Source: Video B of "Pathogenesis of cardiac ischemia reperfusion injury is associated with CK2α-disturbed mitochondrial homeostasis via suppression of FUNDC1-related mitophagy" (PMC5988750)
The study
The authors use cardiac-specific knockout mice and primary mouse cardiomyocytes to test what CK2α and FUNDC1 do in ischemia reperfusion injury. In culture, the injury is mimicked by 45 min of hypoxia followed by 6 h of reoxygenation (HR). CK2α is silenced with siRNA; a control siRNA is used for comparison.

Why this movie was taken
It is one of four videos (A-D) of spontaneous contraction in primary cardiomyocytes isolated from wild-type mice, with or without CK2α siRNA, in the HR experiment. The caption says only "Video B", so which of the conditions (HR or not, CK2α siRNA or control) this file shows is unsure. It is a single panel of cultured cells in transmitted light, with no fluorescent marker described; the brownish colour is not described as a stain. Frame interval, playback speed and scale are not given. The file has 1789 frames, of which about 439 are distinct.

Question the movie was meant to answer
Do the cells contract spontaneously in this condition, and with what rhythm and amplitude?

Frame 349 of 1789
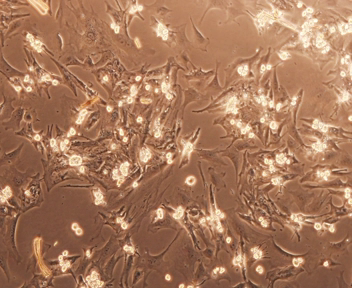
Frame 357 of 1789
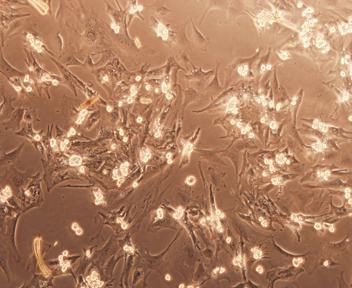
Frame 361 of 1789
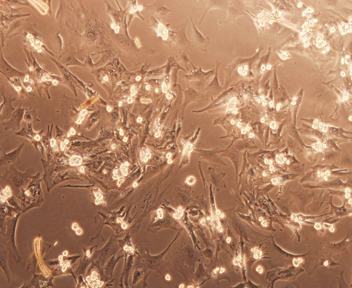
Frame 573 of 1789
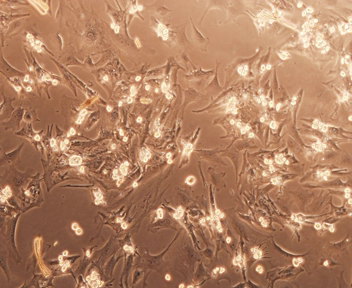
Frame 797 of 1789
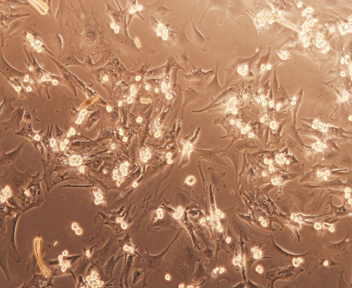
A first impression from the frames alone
Dropped central beats follow a recovery-time rule, with one Wenckebach-like sequence. Seen in frames (onset times from the notes): beats across the gap at about 58, 451 and 700 fail to shorten the central island. They come only about 48, 51 and 42 frames after its previous contraction (10, 400, 658). Apart from the echo-like beat at 1378, nearly every beat arriving 57 or more frames after the last central contraction is followed; the beat at 961 (about 51 frames) is followed only after a long delay of about 27. One run shows lengthening then failure: delay about 18 (553 to 571), 30 (628 to 658), block at 700, then about 12 (811 to 823) after the rest. The central island has visibly relaxed before each failed beat. Established: recovery-dependent conduction block gives this kind of pattern. Inference: excitability, or the weak bridge, recovers more slowly than visible relaxation, so the drops are not random pacemaker skips. Caveats: only three drops, the drop at 451 follows a shortened delay (about 15), and delay correlates only loosely with recovery time.

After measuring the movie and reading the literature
Early beats stall between two heart-cell patches
In one culture of beating mouse heart cells, beats of one patch that came soon after the neighbouring patch had last contracted tended to reach it late, and at least twice did not reach it at all.

The deciding tests, voltage mapping and pacing at chosen intervals, cannot be run on this movie. What follows concerns contraction, in one culture.

Heart muscle passes its beat from cell to cell, least safely where a thin strand must excite a larger mass. Here a right-hand sheet and a central island are separated by a gap, with contracting strands above and below. The right sheet beats 21 times and the island 18. Two right beats come just after an island beat; of the other 19, 16 are followed within 6 to 30 frames.

Two of the three reported misses, at 451 and 700, are secure: the island moves about 6% of a normal beat while the right sheet contracts fully and the frames are live. They come 51 and 42 frames after the last island beat, against 51 to 153 for followed beats (p=0.013; 0.022 without beats following a drop or echo). Delay shortens with rest (rho -0.56, n=16), but weakens to p=0.057 when those same beats are removed, and the right sheet's own interval predicts delay almost as well (-0.54). Recovery of the island and plain beat rate are therefore not separated. The run 18, 30, block, 12 is there; the run before 451 does not lengthen.

The third miss, at 58, is doubtful. The lower strand beats at 73, the island at 106, then the right sheet early at 115. The same order occurs at 1336, 1366 and 1378. In both, the right sheet's lower part leads its top by 3 frames, which none of the other 19 beats shows, though this is below the timing resolution and threshold-dependent. A late crossing that returns as an echo fits; independent firing of the island remains a rival. Equally late crossings elsewhere gave no echo.

The misses differ in place: at 451 both strands contract, at 700 only the upper. Yet the bottom-left patch contracts at 718, so the lower route is not fully explained.

Video C, alone of three sister movies, shows the relation again (rho -0.84, n=13), one echo-like beat, and two misses by another patch, with one contrary success. Videos A and D beat as single sheets. Conditions are unlabelled, so nothing follows about CK2α or injury.

The paper reports only sustained rhythm and amplitude; Figs 1 and 2 plot nothing on conduction. Delay across bridges and recovery-limited block are known. The interpretation that excitability lags relaxation is plausible and untested.

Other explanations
1) Random failure of a weak link (about 12%). For: 2 secure drops only, tie at 51. Against: rank test (0.013-0.022) and delay trends in two movies.
2) Rate of the right sheet, not recovery of the centre, sets delay: cannot be separated (-0.54 v -0.56); this is a variant within the 75%, not excluded.
3) Centre with its own loosely entrained pacemaker (about 8%). For: 106 and 1366 precede the right beat; delays vary; Video C has a beat led from the left. Against: silences of 165-171 frames when input fails.
4) Excited without contracting at 451 and 700 (about 4%): untestable in this movie. I did not test for resetting of later beats and withdraw that argument.
5) Video artefact (about 1%): repeated frames, the dark episode at 346-352 and drift were tested and rejected.
6) Mechanical tugging between patches: not tested.

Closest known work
Nearest opened: PMC3123623 (keyword passages), two cardiomyocyte groups joined by fibroblasts, with delay growing with fibroblast number. Same: a weak bridge delays coupling. Left as new: in a self-formed culture, delay and two or three misses vary beat by beat with recovery or rate.
PMC4935945 (opened by keyword): simulated 2:1 Wenckebach block at a heterogeneity. Same idea of recovery-limited block; model at fast pacing.
PMC4217357 (opened by keyword): review; isthmuses and tissue expansions are prone to source-sink block. Same mechanism class.
PMC5644204, PMC4452796, PMC9541716 (opened by keyword): no matching result passages found.
PMC8178324 (search abstract only): synchronization of clusters.
Recalled, not opened: Delmar and Jalife on slow recovery of excitability; Rohr and colleagues on block at expansions.

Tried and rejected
Drift-dominated first traces were corrected. False onsets at 346-355 were masked. A sharp threshold was rejected (51 both passes and fails). Bottom-strand recovery does not separate outcomes (60 both ways). A single bridge is not supported: strands behave differently at 451 and 700. The bottom-left patch was not used as a relay because of extra beats. Video C low-amplitude events at 1225-1250 (looks like a held frame) and around 1435 were not used. Counting 58 as conducted with delay 48 strengthens the delay trend (-0.64, n=17), but this was chosen after seeing the data and is not offered as proof.

